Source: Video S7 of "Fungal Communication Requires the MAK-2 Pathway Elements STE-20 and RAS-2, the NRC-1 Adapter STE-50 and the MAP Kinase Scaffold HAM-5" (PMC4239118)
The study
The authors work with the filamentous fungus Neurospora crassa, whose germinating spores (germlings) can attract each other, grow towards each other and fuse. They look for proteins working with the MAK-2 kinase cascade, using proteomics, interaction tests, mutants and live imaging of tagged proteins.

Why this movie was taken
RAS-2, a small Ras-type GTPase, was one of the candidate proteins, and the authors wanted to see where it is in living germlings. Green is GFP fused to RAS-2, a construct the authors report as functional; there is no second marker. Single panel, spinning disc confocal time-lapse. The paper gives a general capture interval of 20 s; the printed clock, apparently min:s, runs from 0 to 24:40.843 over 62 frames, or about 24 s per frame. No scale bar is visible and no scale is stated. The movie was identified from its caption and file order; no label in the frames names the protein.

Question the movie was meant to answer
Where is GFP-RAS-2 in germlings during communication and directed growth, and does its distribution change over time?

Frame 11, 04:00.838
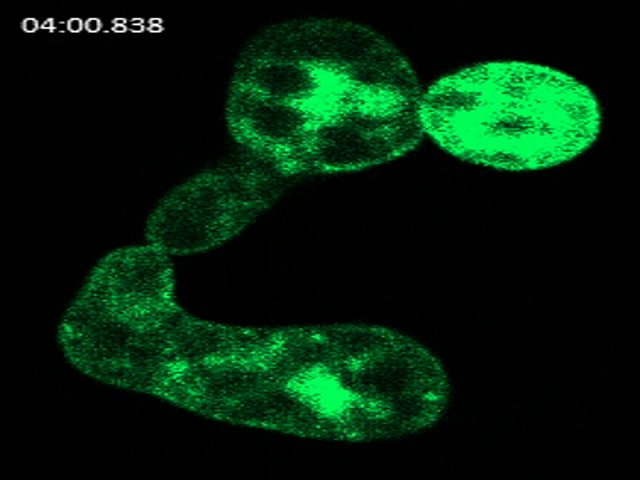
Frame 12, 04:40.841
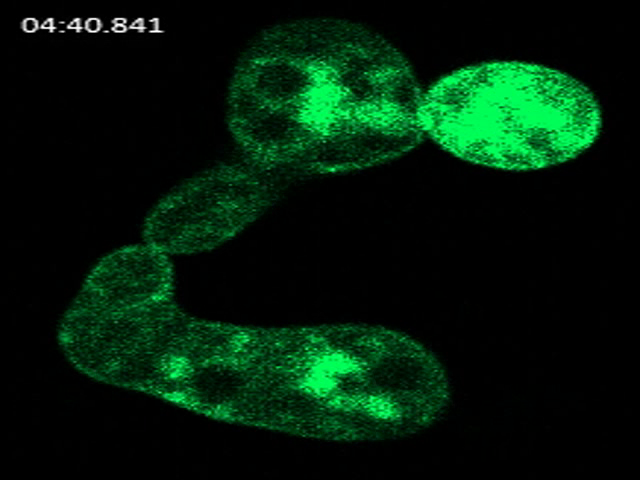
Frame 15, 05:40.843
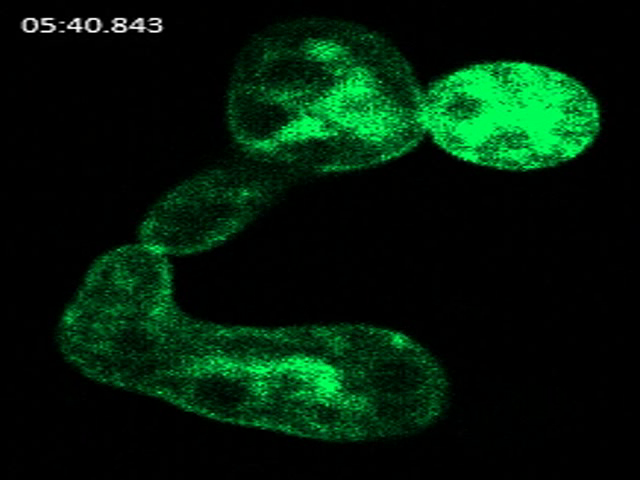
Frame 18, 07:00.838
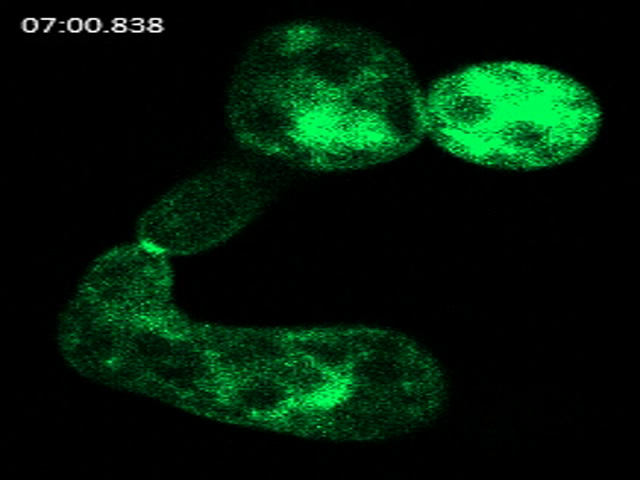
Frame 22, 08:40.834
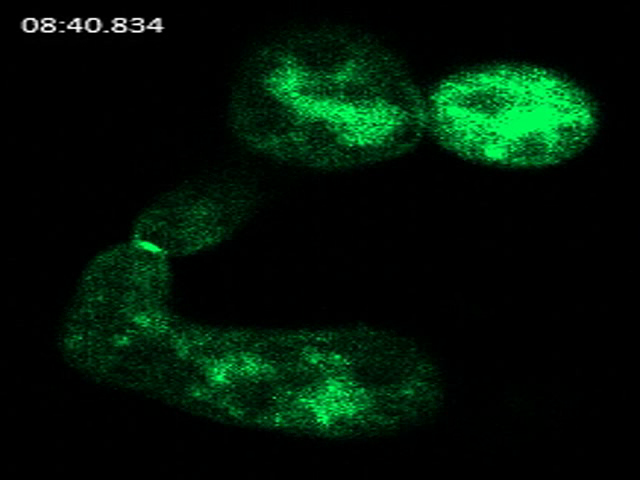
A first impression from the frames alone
RAS-2 assembles at the cell contact after touch, with a delay, and without any earlier tip cap. Seen: the rims meet by about 04:00 with no cap on either tip. A weak patch is present at 05:40, a clear bar at 07:00, and a display-saturated bar from 08:40 to 14:00 while internal bodies reshape every 20-40 s. Known: MAK-2 and SO alternate at tips before contact, and MAK-2 and HAM-5 gather at the contact afterwards. Inference: RAS-2 joins a post-contact, fusion-site assembly triggered by touch or wall adhesion, and is not visibly part of the pre-contact alternation. The lag of roughly two to three minutes suggests a recruitment step rather than two membranes simply overlapping. The pre-contact record is only about four minutes from one pair.

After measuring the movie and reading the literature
Ras protein collects where two fungal cells touch
In the one pair of germinating Neurospora spores filmed, tagged RAS-2 built up at the contact to more than two overlapping membranes would give and thinned out again about 13 minutes later; the build-up was already reported, and the claimed delay after touch is not secure.

The tests that would decide the mechanism cannot be run here: there is one germling pair, no membrane dye, no inert membrane GFP and no pore marker. Everything below is about that single contact (1 of 1).

When the two germlings meet, tagged RAS-2 gathers at the face they share. Relative to the free rims, the place is at 0.4-0.7 in all ten frames before the rims meet, 1.4 at 04:00, about 2 at 05:20, 2.3 at 05:40 and 3.7 at 07:00. Two membranes lying together should give about 2 at most. My rim average is somewhat unfavourable to that rival, and the rims dim meanwhile; using the brighter earlier rim, 07:00 still gives about 3.0. So the value at 05:40 is marginal and the one at 07:00 is clear. A focus step near 08:40 and display clipping from about 08:00 to 17:20 make the plateau unmeasurable, but the excess came first.

No obvious cap precedes contact: facing rims are 0.5-1.2 times the side rims, with a mild excess in the first two frames. STE-20 shows caps on both tips (by eye), and STE-50 alternates. Only four minutes precede contact, so RAS-2 alternation is not ruled out.

The lag is the weak part. The paper's DIC image of this pair at 00:00 already shows the cells touching or nearly touching, while GFP outlines are about 0.4 um apart, roughly two walls. Touch is uncertain by up to four minutes. The brightening also accompanies growth of the patch from about 0.4 to 1.2 um, and a patch smaller than the optical slice looks dim.

The first reader left out that the bar is transient. Its excess falls by more than half between 17:20 and 19:00 and by 82% over frames 45-53, against 16% for the lower-cell body. The fall is uneven, with rebounds at frames 50 and 56, and the centre is sometimes dimmest. An opening pore would do this, but so might a local focus change; untested.

The core finding is in the source paper: text, Video S7 caption ('strongly accumulates at the contact point') and Fig 5B. Similar post-contact gathering is published for MSS-4, which spreads around the opening pore, and for CSR-3, which has no earlier tip location. What is left as new is a ratio and a late loss in one pair. The other RAS-2 movie, S9, shows a hypha only.

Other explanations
1. Two rims overlapping: predicts at most about 2x. Fits frames 11-14 (1.4-2.0), marginal at 15 (2.3), fails at 18 (3.0-3.7). 7% for the whole bar.
2. Extra or folded membrane, or local vesicle delivery, enriching any membrane protein. Needs a membrane marker; cannot be run here. For: MSS-4 and other proteins gather at the same place. Not excluded; about 35%, can coexist with RAS-2 recruitment.
3. Focus change: step at frame 22 inflates later ratios, but the bar was already 3.7-4.0x at frames 18-21. 3%.
4. Partial-volume effect making a false lag: brightness and length rise together. About 45% for the lag only; needs several planes, cannot be run.
5. Bleaching or focus causing the late loss: excess falls 82% (1735 to 304) over frames 45-53 while the lower-cell body falls 16%. Bleaching 5%. Local tilt or focus 15%: frames 50 and 56 rebound, and frames 61-62 are dim overall.
6. RAS-2 alternates at tips but was missed: about four minutes before contact, while STE-50 alternation is reported at three to five minutes. Not excluded; about 20%.

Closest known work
Nearest: PMC4239118 (source, opened): same protein, same pair, same accumulation. Left as new: only the measured ratio, the absence of a sustained cap in ten frames, and the late thinning, each in one pair.
PMC3521734 (opened): GFP-MSS-4 accumulates at the contact and then spreads around the opening pore (20 fusion events). Differs: caps on both tips before contact.
PMC12561907 (opened): CSR-3 is cytoplasmic before contact and accumulates at the contact zone on touch; MAK-1 is also said to accumulate on contact. Same contact-triggered pattern, different proteins.
PMC13075794 (opened): SO and EOP-1 alternate at tips, then gather at the contact; no RAS-2 in returned passages.
PMC4238974 (opened): HAM-5 at fusion sites; RAS-2 mentioned only by citing the source paper.
PMC13108886 (opened): active-Cdc42 reporter rapidly disappears at fission yeast fusion sites; different protein.
PMC6070293 (not opened, abstract opening only): Ras1-GTP in a dynamic mating patch in fission yeast.

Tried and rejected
Recovering clipped values from the blue channel: blue is about 88 wherever green is 255, so it is clipped too. Reading a cap from the tube tip at frames 1-2: 1.15-1.18, gone by frame 3. The cap measure has no positive control run with identical code; STE-50 alternation was shown only by a peak trace in a box at the tips (37 to 191 over frames 1-9 of S1) and STE-20 caps only by eye, so 'no cap' means no obvious cap. Dating membrane touch: outlines merge under threshold from frame 6 but look dim and defocused until 10-11. The spore-conidium junction as a non-fusing control: no bar by eye in the supplied sheets, but not measured because the conidium is saturated. Centre-first dimming as proof of a pore: rejected, the line is continuous again at frame 56.

